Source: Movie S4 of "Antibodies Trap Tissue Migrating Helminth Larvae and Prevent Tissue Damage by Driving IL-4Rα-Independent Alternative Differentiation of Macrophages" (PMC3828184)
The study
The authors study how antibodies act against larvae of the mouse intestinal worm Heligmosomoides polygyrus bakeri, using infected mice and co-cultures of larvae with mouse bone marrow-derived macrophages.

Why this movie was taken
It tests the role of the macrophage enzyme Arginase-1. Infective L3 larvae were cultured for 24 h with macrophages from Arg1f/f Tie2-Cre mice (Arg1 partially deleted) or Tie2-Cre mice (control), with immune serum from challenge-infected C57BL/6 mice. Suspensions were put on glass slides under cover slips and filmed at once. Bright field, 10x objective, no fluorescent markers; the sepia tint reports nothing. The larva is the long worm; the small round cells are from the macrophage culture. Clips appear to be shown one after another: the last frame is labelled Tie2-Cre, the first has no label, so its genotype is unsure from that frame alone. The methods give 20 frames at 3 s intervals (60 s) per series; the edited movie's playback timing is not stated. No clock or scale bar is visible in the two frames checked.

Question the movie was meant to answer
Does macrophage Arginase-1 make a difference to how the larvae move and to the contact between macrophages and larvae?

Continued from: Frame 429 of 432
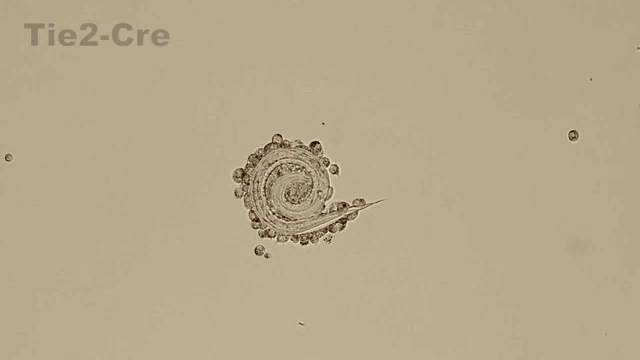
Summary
Macrophages cannot engulf an H. polygyrus larva, so they act on it from outside. In other work, serum antibody and complement let them grip the surface. The larva resists with body-wall muscle bending a pressurised body. Every clip begins after 24 h of co-culture, so the movie shows the outcome, not the onset, of the attack. Each clip holds only ten different images, about half a minute if they are 3 s apart, so stillness is sampled briefly.

Five larvae with Arg1f/f Tie2-Cre macrophages come first. One uncoils and recoils (frames 1–54), one sweeps its sheathed end over once and partly back (55–108), a pair bends in every new image (109–162), and a heavily coated one swings its blunt end ever more slowly (163–216). Bound macrophages ride through these bends while most free cells stay put.

Four Tie2-Cre control larvae follow, and none opens its coil. The first only twitches its tail projection in the last image (217–270). The second is active inside its coil, where its inner end pushes out and withdraws twice (271–324). The third eases one bit of its outer turn outward and stops (325–378). The fourth dips its tail slightly and raises it again (379–432).

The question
The movie answers partly. Larvae made larger movements with Arg1f/f Tie2-Cre macrophages: compare the posture changes between frames 109 and 144 with the almost unchanged coils at 217–267 and 325–375. In the paper's Movie S2, two larvae with wild-type macrophages and immune serum were also nearly still. This fits Arginase-1 helping to limit movement. Contact occurs in both groups, so normal Arginase-1 levels are not needed for attachment. Whether Arginase-1 alters grip or cell number is unresolved, because controls that barely move hardly test grip and coverage varies widely.

The groups overlap: the second control (271–324) moves at least as much as the two quiet Arg1f/f Tie2-Cre larvae (55–108, 163–216). Deletion was partial, the larvae were few and perhaps selected, and stillness could mean paralysis, restraint, rest or death. A later study found that Tie2-Cre Arg1fl/fl mice trapped larvae as well as controls in vivo (PMC10109486), so any effect on movement here need not decide trapping in the gut.

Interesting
1. The second control's inner end moves actively while its coil never opens (271–324). Its muscle works, so the coil may be held shut, by cells, sheath or tone elsewhere, rather than paralysed. Its cover is patchy, which argues against a simple coat of cells. Confidence is moderate for the movement, low for the cause. Detaching the macrophages and watching for uncoiling would separate restraint from lasting muscle or nerve damage.

2. Macrophages line the outer turn at 429, with no clear layer between the inner turns, whereas the vigorous larvae carry cells on inner faces of their bends too. The coat may record when a larva stopped uncoiling. In the paper's Movie S6, larvae in ornithine, putrescine or spermidine without macrophages still bend and do not lie in tight, still coils, so these products alone may not produce this posture. Confidence is low to moderate, since the control at 375 seems to enclose cells. Filming from the start, and adding differently dyed macrophages late, would show whether coiling precedes binding.

3. Some cells appear to hold the loose sheath (frame 16) or one another: a chain travels with the larger worm's ring (129–159). Such cells may affect the larva little. Confidence is moderate for the chain, lower for the sheath. Comparing exsheathed with sheathed larvae, using labelled cuticle and confocal imaging, would test it.

